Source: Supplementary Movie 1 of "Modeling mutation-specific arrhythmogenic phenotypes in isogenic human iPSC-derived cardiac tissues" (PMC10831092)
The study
The authors edit the potassium channel gene KCNH2 (hERG) in the human iPSC line 409B2, introducing N588D or N588K, mutations reported in patients with long and short QT syndromes respectively. They mix derived cardiomyocytes and mesenchymal cells into 3D cardiac tissue sheets (about five cell layers, about 100 µm thick) and study their electrical activity and beating.

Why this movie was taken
To visualise how beating motion spreads across a sheet. It shows one sheet from clone LQT26 (N588D on one allele, silent L589L change on the other), in a single panel. No fluorescent marker: motion vectors are computed from video by block matching (Motion Vector Prediction) and deformation speed, always positive, is colour-mapped. No colour key is shown; purple/blue is presumably low and red high. Speckle outside the sheet may be noise. Recording was at 18 to 150 images per second; the rate for this movie and its playback speed are not stated. Scale bar 1 mm.

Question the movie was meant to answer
Where and when does motion occur in the sheet, and how does it spread over time?

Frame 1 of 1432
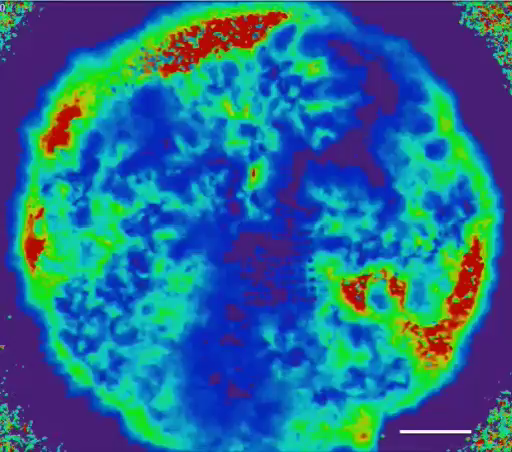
This cardiac sheet, roughly 6.5 mm across and only about five cell layers thick, is a network of human cardiomyocytes mixed with mesenchymal cells. In such tissue, an action potential passes between myocytes through gap junctions, calcium enters and triggers further release from the sarcoplasmic reticulum, and sarcomeres shorten. hERG channels carry IKr, the potassium current that helps end each action potential. The N588D allele here is linked to long QT, so repolarisation is probably slowed, and prolonged, uneven recovery can favour premature beats or re-entry. The movie asks whether beating motion sweeps the sheet in order or breaks up.

At this moment the sheet is moving unevenly. Deformation is fastest in separate arcs along the rim and in a patch extending inward from one of them, while a broad central band is nearly still. Neighbouring regions may therefore be in different phases of the beat, but the rim may also simply travel farther as the sheet shortens toward its middle. Because speed is always positive, fast tissue could be contracting, relaxing or being pulled passively by neighbours, and slow tissue could be resting or paused at peak shortening. One frame cannot yet reveal an origin or direction of spread.

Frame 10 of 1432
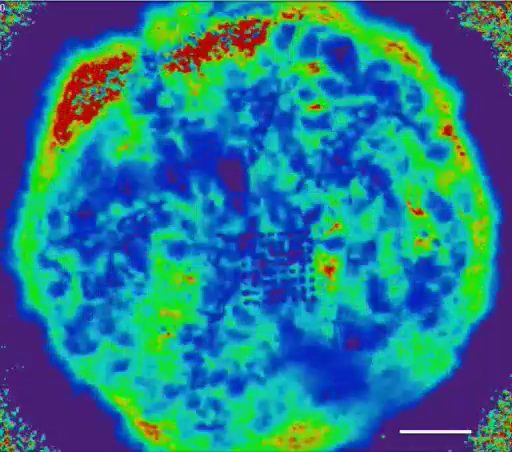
Motion is now travelling through the sheet in sequence, and most of it turns around the tissue instead of appearing everywhere at once. On the side where fast motion reached inward, the active rim shifts counterclockwise while its trailing end slows, and the inward patch then shrinks to small spots. On the opposite side, the fast upper arc widens at both ends, mostly counterclockwise but also a short way clockwise, before splitting in two. The quiet band turns counterclockwise at both ends, which weakens the idea that the rim merely travels farther in a synchronous beat.

Neighbouring myocytes are probably being activated in succession, with excitation circling through tissue that has recovered. In other cardiac tissue, slow or uneven repolarisation can favour such re-entry. The short clockwise spread along the upper rim is not explained by simple rotation, and a focal start there, or an off-centre wave with passive recoil, could look similar. No full turn has been seen. The regular lattice at the centre is probably electrodes beneath the sheet, which may lower measured speed there, so a still rotation core cannot be assumed.

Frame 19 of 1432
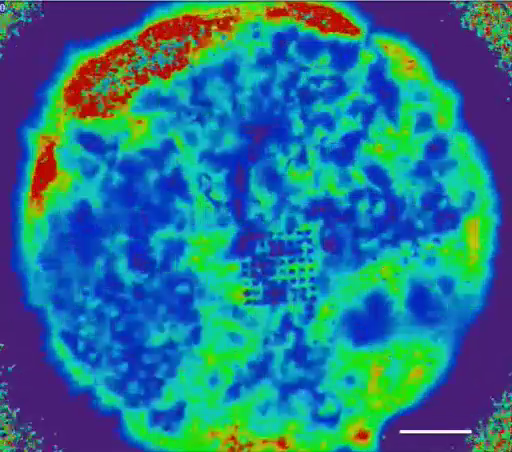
The sheet keeps activating in sequence, and most of the pattern still turns counterclockwise. The fast rim advances into the neighbouring edge, where motion had been moderate. On the opposite side, fast motion leaves one stretch of rim and builds in the next sector, where the tissue had been slow, while the quiet patch ahead of it shifts the same way. This supports successive excitation of neighbouring myocytes.

Two opposite fast sectors need not mean two waves. Because shortening and relaxation both register as speed, a single circulating wave could put contracting and relaxing tissue on opposite sides, with peak shortening and rest between them. Slowed repolarisation could prolong that pause, but this movie does not measure it.

One change does not fit simple rotation: the rim behind the fast sector also speeds up, and its far end then fades. That may be relaxation, recoil or a second activation. A full turn has still not been seen.

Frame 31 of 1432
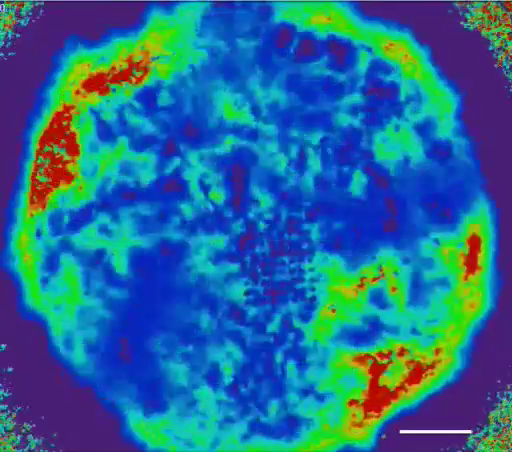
The excitation wave is still circulating: both fast sectors, nearly opposite one another, have stepped counterclockwise along the rim by a similar amount, roughly a tenth of a turn. Matching pace suggests that they are linked, as expected if one rotating wave makes tissue shorten in one sector while tissue it reached earlier relaxes in the other. Two coupled wavefronts would look similar. The quiet tissue between them shifts the same way, and the opposite sector now reaches inward, so activity is not confined to a freely moving edge.

Behind the larger sector, a stretch of rim that was fast earlier slows, then speeds up again. That short pause fits peak shortening followed by relaxation, although recoil or a second activation remains possible. The extra rim activity from the last note fades within this interval, but it fades last, after the top of the rim beside it has already slowed. Motion therefore seems to pass a short way clockwise along this one stretch, against the rotation. A second wavefront meeting the main one, or mechanical pull, could do this. A full turn remains to be shown.

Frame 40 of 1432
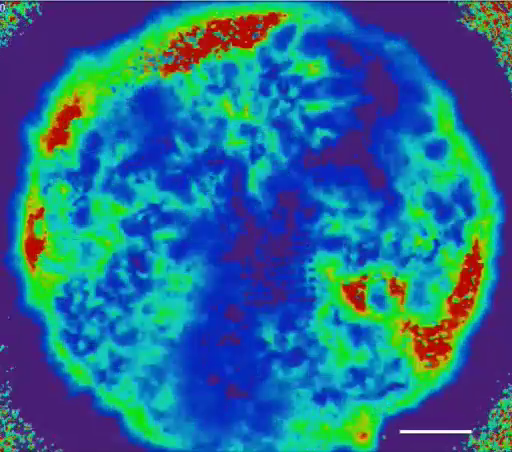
The wave keeps circulating, and the best evidence is now the slow tissue. Both quiet sectors, still on opposite sides and joined across the slow centre, turn counterclockwise by roughly a ninth of a turn. The leading end of one fast sector advances along rim that had just gone quiet, as expected if resting or recovered myocytes are excited by their neighbours. Opposite it, two fast patches travel in tandem and keep a pause between them.

Well behind those patches, a long stretch of upper rim that had been slow accelerates abruptly. It had gone quiet before its clockwise neighbour did and now speeds up while that neighbour is still quiet, so the order along this short stretch again runs against the main rotation. Motion could be starting here and spreading both ways, or late relaxation could produce it. Fast motion also strengthens across the sheet at nearly the same moment, so mechanical pull through the shared tissue is plausible too. A full circuit is still unproven.

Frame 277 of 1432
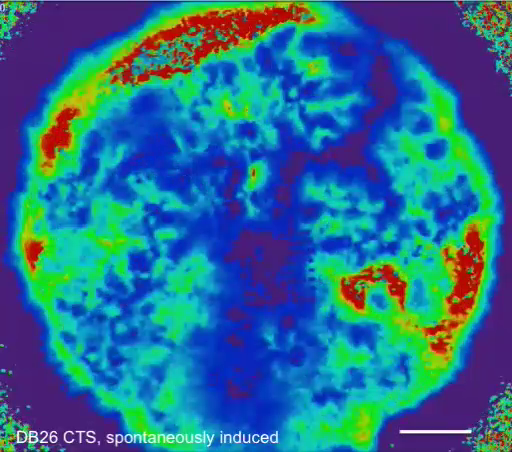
The sheet is still in the same self-repeating state: about seven repeats later, the fast and quiet sectors lie almost where they did before, slightly further round. The speckle outside the sheet is new in each repeat, so these are separately recorded repeats and not a replayed clip. This regularity favours stable re-entry over uncoordinated firing, although a steady focal source would be regular too. The caption now reads "spontaneously induced", so the rhythm probably arose without deliberate pacing.

Over the latest cycle, motion travels counterclockwise from the lower edge toward one side. The quiet sectors turn about half a circle, each roughly taking the other's place. Two wave arms could do this, or one wave if its contraction and relaxation look alike in speed, so the single-wave reading stays open. I saw no sector complete a full turn within this cycle.

One stretch of rim stays fast through nearly every phase. That edge probably deforms most, perhaps because it is looser or more strongly contractile, so its speed alone should not be taken as marking the wave's origin.

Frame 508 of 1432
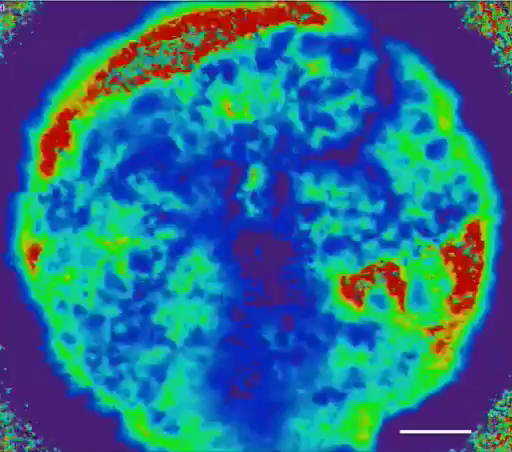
The sheet has stayed in the same rotating rhythm. Its fast and quiet sectors return to almost the same places, down to small local patches, with no break-up or stopping. Stable re-entry through a fixed tissue path would give this regularity, and the noise around the sheet still differs between repeats, so the regularity belongs to the recording and not to a looped clip.

Within each repeat, the two quiet sectors again turn about half a circle counterclockwise and exchange places. The persistently fast rim moves in separate pulses, with a short gap between them. Many other rim sites also give two unequal pulses per repeat, the weaker first and the stronger about a third of a repeat later. If these are shortening and relaxation, one repeat is a whole beat, and a half turn per beat favours two wave arms; I would now lean less on the single-wave model. Passive pull could also add a pulse, so this remains tentative. The pattern briefly freezes before jumping onward, probably a playback hold, so it should not be read as slowed conduction.

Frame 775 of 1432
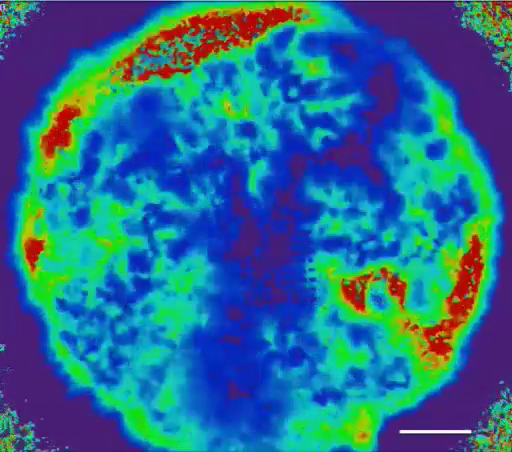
The sheet has kept its rotating rhythm, with no sign of fatigue or break-up: at a matched phase the same rim sectors and the same inward patch are fast, and the quiet tissue has almost the same layout. Within the latest repeat, fast motion again passes counterclockwise along the lower rim, reaching that inward patch late. The two quiet sectors again turn half a circle and exchange places. Probably, neighbouring myocytes keep re-exciting one another as they recover.

The motion still nearly holds and then leaps ahead at times, which tissue would not be expected to do, so small differences in timing between repeats cannot be trusted. The repeats themselves are separate events, because the background noise never recurs with them. Neighbouring repeats look closely alike. If one wave gave shortening in one repeat and relaxation in the next, the two would have to match in speed almost everywhere, so the lean toward two wave arms stands. It is still tentative, since a speed map cannot show which pulse is contraction.

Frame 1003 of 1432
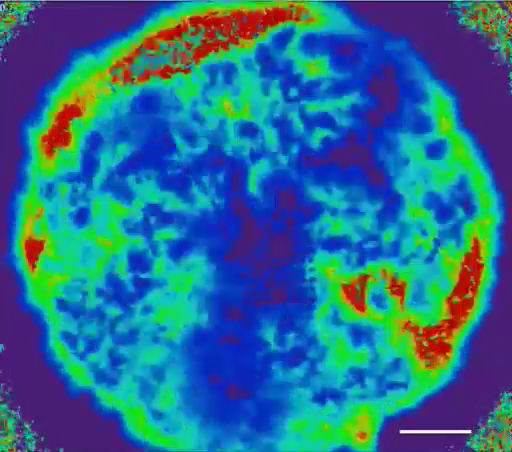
The sheet shows no lasting change: at a matched phase, the same rim sectors, inward patch and quiet tissue recur, so there is no sign of a shifting path or slowing. The close match is in the tissue's own motion, while the speckle around the sheet is different. These repeats therefore count as independent evidence that the rhythm is long-lived and follows a fixed path, probably set by the structure of the tissue.

Within the repeat, fast motion runs counterclockwise from the lower edge, up one side and along the adjoining upper rim as a thinner arc, about half a circuit. Tissue there is probably activated in succession. Across the sheet, fast motion passes down the opposite side, but it weakens before the lower edge becomes fast again, so a continuous full circuit is still not traced. Two wave arms, or one wave seen in both shortening and relaxation, both remain possible.

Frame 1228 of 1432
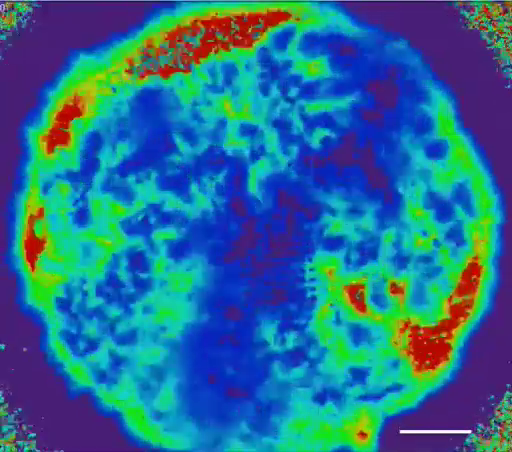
The sheet keeps the same rotating rhythm, with no lasting change. The quiet tissue, inward patch and rim sectors recur at a matched phase, and the small differences fit a slightly different moment in the repeat rather than a drifting path.

One gap in the circuit can be narrowed. My last note had motion weakening before the lower edge turned fast again. Now a moderate band follows the fading side, moves counterclockwise through the adjoining lower rim, then strengthens along the lower edge. Myocytes there are probably activated in succession but deform less, so a faint stretch need not mean conduction block. The upper rim remains the weak link: an arc arriving from the other side fades as it nears the persistently fast edge, then that rim goes quiet and speeds up abruptly. Re-entry fits best, but an unbroken circuit is still unproven, and two wave arms or one wave seen twice per beat both remain possible.

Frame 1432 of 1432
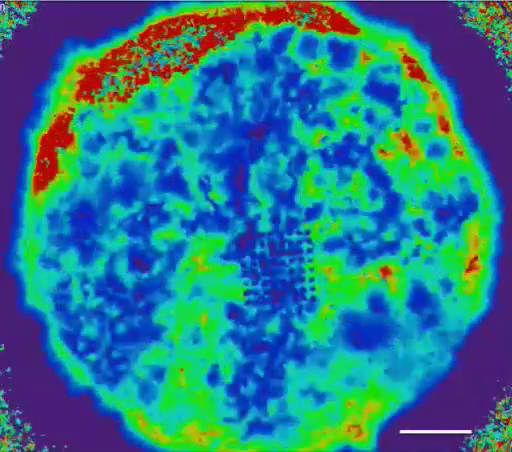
The sheet ends in the same rotating rhythm, and the differences from the last note are a shift of phase within the repeat. The quiet lower tissue again passes counterclockwise, from one side through the lower edge to the other, while fast motion precedes it up that side to the upper rim. Myocytes along this path are probably excited in succession.

The upper rim is still the weak link. The arriving arc now comes close to the persistently fast edge, with only a narrow moderate stretch between them, but the edge also spreads toward it, against the main rotation. Both then fade at the matched phase one repeat earlier. That could be two activations meeting, or relaxation and passive pull overlapping a wave that passes through. Beyond it, paired pulses do travel counterclockwise down the far side, which fits shortening and relaxation.

Rotating spread is therefore well supported and re-entry is likely, but unproven. Electrical mapping would be needed to settle it, and with no control sheet here, the mutation's role cannot be judged.

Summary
This thin human cardiac sheet works as a coupled excitable tissue: myocytes are probably excited by their neighbours through gap junctions, then shorten and relax, which registers as deformation speed. Between frames 1 and 40, fast and quiet sectors turned counterclockwise around the sheet, by roughly a tenth of a turn from frame 19 to 31. In each repeat the two quiet sectors moved about half a circle and exchanged places. The pattern repeated about every 38 frames to frame 1432, roughly 37 repeats, without slowing or break-up. The repeat shortened slightly, from about 39 to 37.5 frames, but playback holds are commoner early, so this need not be the tissue. Real time is unknown because the frame rate is not stated. The noise around the sheet never recurs with the pattern, so this is not a replayed clip. Re-entry is likely. Long-QT repolarisation could favour it, but no control sheet is shown, and in ring-shaped sheets of human iPSC cardiomyocytes circulating waves arise spontaneously in most samples (PMC10850789).

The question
The movie answers this partly. Motion is fastest along the rim and in one patch reaching inward, while much of the centre stays slow. It spreads in sequence, counterclockwise around most of the rim: from the upper rim down one side, along the lower edge and up the other side. Along a short stretch of upper rim, about 50 degrees, it runs clockwise instead and meets the arriving arc (frames 16 to 22, 1228 and 1432). Counted once around the rim, the delays add up to two repeats. That supports rotation, since a single source whose waves met on the far side would add up to none, but a focal start at the upper rim is not excluded. Speed has no sign, so contraction, relaxation and passive pull cannot be separated. In other human iPSC cardiomyocyte sheets, contraction did not start in the order of electrical excitation (PMC7511828), so an electrical origin cannot be placed from motion.

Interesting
First, the quiet sectors turn only half a circle per repeat. The sheet may hold two wave arms, or one wave seen in both shortening and relaxation. Neighbouring repeats look closely alike, and many rim sites give two unequal pulses within one repeat, so I lean toward two arms. The timing also turns around two places on opposite sides of the lattice, about 1 to 1.5 mm from the centre, through the whole movie. These may be two cores, though speed there is low. Simultaneous voltage-dye and motion imaging would decide, by counting activations per turn.

Second, the rim deforms in paired pulses in most repeats, the weaker usually about a third of a repeat before the stronger, and the upper rim is where opposite directions of spread part. I am confident of the pairing, less so that it is shortening followed by relaxation at a loose or strongly contractile edge. Signed strain with calcium imaging would test this; blocking contraction with blebbistatin would show whether activation there persists without mechanical pull.

Third, the inward fast patch recurs in the same place (frames 1, 277, 1003), beside one of the two turning places. Its position looks fixed, so local myocyte density, fibre alignment or mesenchymal content may shape motion, and perhaps anchor conduction. I am moderately sure it is structural. Staining the same sheet for troponin, vimentin and connexin 43, and registering it to the motion map, would test this.

